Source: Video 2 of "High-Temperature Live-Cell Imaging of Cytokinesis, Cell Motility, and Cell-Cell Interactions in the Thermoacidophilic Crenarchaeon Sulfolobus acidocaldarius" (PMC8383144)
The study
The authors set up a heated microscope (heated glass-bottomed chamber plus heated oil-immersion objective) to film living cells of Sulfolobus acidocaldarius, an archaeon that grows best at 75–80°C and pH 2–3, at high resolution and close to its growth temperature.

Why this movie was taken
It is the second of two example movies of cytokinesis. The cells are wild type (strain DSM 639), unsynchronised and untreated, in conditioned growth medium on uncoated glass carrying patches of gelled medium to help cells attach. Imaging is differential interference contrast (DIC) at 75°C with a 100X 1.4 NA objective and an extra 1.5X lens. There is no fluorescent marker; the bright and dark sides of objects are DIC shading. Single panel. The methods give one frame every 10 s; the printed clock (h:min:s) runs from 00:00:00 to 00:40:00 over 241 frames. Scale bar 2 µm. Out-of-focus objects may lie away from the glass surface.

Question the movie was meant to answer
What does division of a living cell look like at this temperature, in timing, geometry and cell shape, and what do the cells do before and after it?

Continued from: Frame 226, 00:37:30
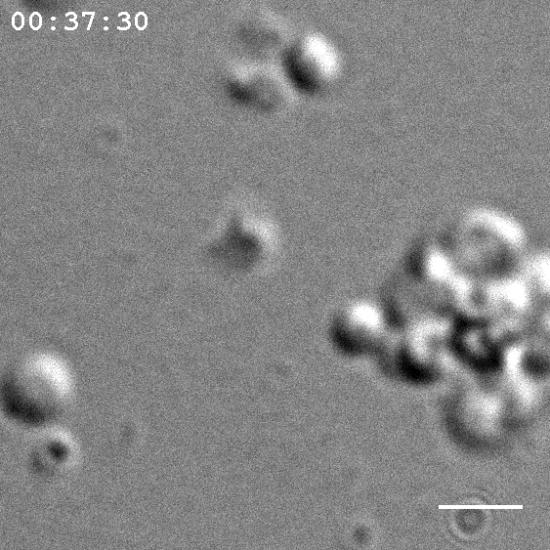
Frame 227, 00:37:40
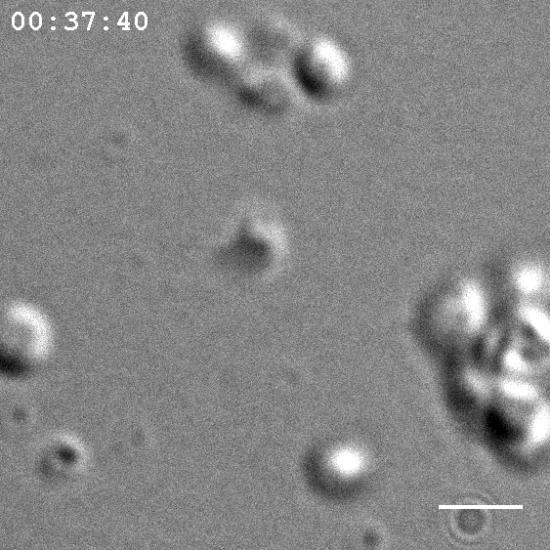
The outer daughter stays held beside the anchored bodies, round and unfurrowed, and moves only with their shared drift of about 0.2 µm. Its sister's fate is now harder to trace. A round cell about 1.4 µm across has arrived on the far side of the anchored bodies, roughly 2.6 µm from the daughter, and another has appeared in open medium below the clump. Either could be the released sister or an unrelated free cell, so neither adds evidence about abscission.

The clump has moved about 2 µm away and shows a different face. The round cell that projected from its near edge is no longer recognisable there. It may have detached and become the lower newcomer, which would mean not every member is firmly bound, but tumbling could equally have hidden it.

The lone cell at the left edge swings about 1.3 µm away from the small stationary body, reversing its last step, which suits a loosely held or diffusing cell better than directed swimming.

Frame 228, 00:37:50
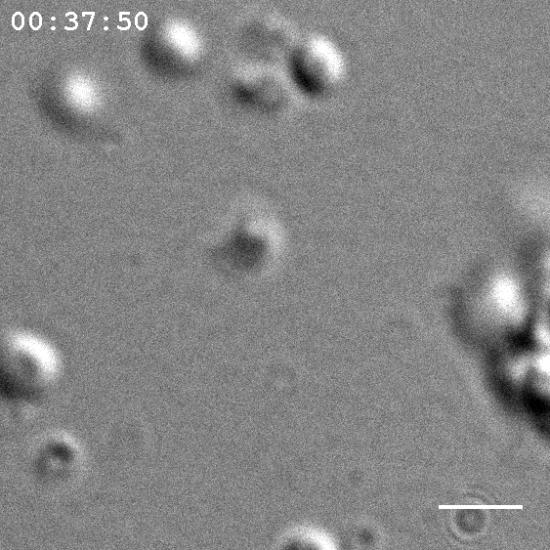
The remaining daughter keeps its hold on the surface while the cells around it come and go, so no new step of division is seen. It stays beside the anchored bodies, moving only about 0.1 µm with them, and remains unfurrowed. The round cell that arrived on the far side of those bodies has already moved about 0.9 µm away from them, so merely reaching the gel or debris does not make a cell stick.

Another cell appears about 2.7 µm beyond that visitor. The two are not daughters of a division here, since the visitor showed no furrow and kept its size; the newcomer probably drifted in. Either could still be the released sister.

The clump moves about 1 µm toward the edge of view with a rounded member still on its near side, so it remains bound. The cell in open medium has gone from its place; the one now at the lower edge, about 2 µm away, is probably it, free and diffusing or swimming. The left-edge cell moves back about 0.7 µm, consistent with loose restraint.

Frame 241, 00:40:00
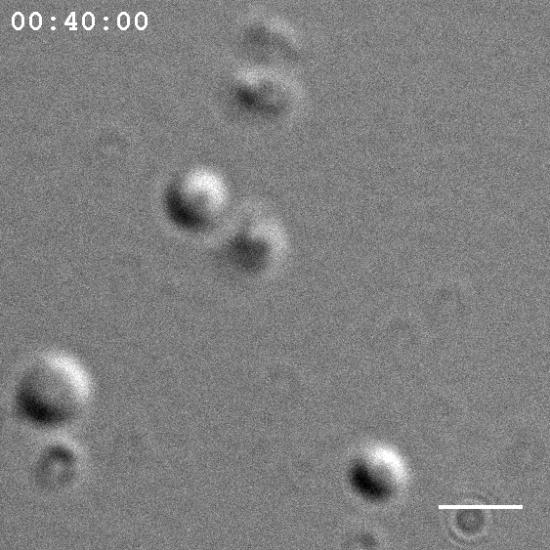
The second daughter has also left, ending the sisters' association. It held its place beside the anchored bodies until 38:20 and was gone by 38:30, about 11 minutes after the furrow nearly spanned the parent. No sister was visible beside it by then, so its surface attachment probably failed, with thermal motion, flow or pilus-driven twitching carrying it off. Blurred cells passed over the anchored bodies at 38:40–39:00, the last almost in the daughter's old place, and all were gone by 39:10; they could be a brief return or visitors.

Across the movie, visible constriction took about a minute and a half, but the near-equal daughters stayed paired for about eight minutes more. ESCRT-III furrowing is thus fast relative to release, though DIC cannot time abscission itself.

No second division is seen. Two cells touch or nearly touch at the left edge from about 38:40 to 39:30, are unequal, about 1.4 and 1.8 µm, and separate by 39:40, another transient contact between neighbours. The larger resembles the parent in size but has no furrow; the roughly 1.4 µm cells at the end could be daughters or strangers. The clump is out of view by 38:10.

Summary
Sulfolobus acidocaldarius divides by pinching a flexible, S-layer-covered membrane. From other work, an ESCRT-III ring at mid-cell does this once proteasomes remove CdvB, freeing CdvB1/CdvB2 to constrict while Vps4 disassembles polymer, and the S-layer helps by flattening the membrane beside the furrow (PMC12207459). None of these proteins is labelled here.

A large cell, very probably the one present at the start, settled near anchored bodies by about 07:00. It stayed rounded and about 1.8 µm across, withstanding repeated brief contacts. Still unfurrowed at 25:50, it was angular and indented on both sides at mid-cell by 26:00, and the furrow nearly spanned it by 27:20–27:30. The near-equal daughters then stayed paired, flattened together, for about eight minutes, slipping and rocking against each other. At 35:30, as a passing clump came against the inner one, they came apart and rounded to about 1.4 µm. The gap widened in steps to 2.9 µm by 37:20. The inner daughter had left by 37:30 and the outer by 38:30, so abscission was almost certainly complete. Other cells came and went, touching and parting, and a clump of adhering cells tumbled past from about 33:10 to 38:00.

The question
The movie answers partly: clearly for furrowing and shape, poorly for abscission. The parent is round at 25:50; from 26:00 to 27:30 it elongates modestly and furrows symmetrically at mid-cell, in about a minute and a half. The daughters remain paired through 35:20 and stand apart as separate round cells from 35:30, nine and a half minutes after the furrow appeared. That total agrees with the roughly ten minutes reported for dividing control cells (PMC12207459). Beforehand the cell rests, attached and rounded, for about 19 minutes; afterwards the daughters hold nearby positions briefly, then leave. DIC cannot show when the ring assembles, whether a thin bridge persists, or exactly when it is cut. This is one division, so it gives no measure of variability. In the companion division movie the furrow took a similar two minutes, but one daughter left only about two and a half minutes later, so the paired phase may vary widely. At 40:00 the remaining cells' identities are unknown.

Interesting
1. The daughters stayed paired for eight minutes after rapid furrowing, then separated suddenly. A late abscission step, S-layer adhesion or shared attachment to the surface could hold them; the clump touched them in the same ten seconds as release, and in the companion movie a neighbour was also in contact when a daughter left. The delay is certain, its cause is not. Membrane dye with photobleaching of one daughter, plus Vps4 mutants, would test for a bridge.

2. Two 1.4 µm spheres have about 20–25% more surface than one 1.8 µm sphere. The cell may add or stretch envelope, or the parent may have been flattened with surface to spare. My confidence is low, because cell height was not measured and small diameter errors matter. Three-dimensional imaging with membrane and S-layer labels would test this.

3. Before settling and after dividing, the cells moved in jerks between holds, and neighbours made short contacts. This resembles the twitching that retracting Aap pili drive in this species (PMC11178785), but no pili are visible, and thermal motion against weak attachments could look similar at one frame per 10 s. Filming an Aap-deficient mutant would decide. The clump's glue, whether pili, S-layer or gel, is equally unknown.

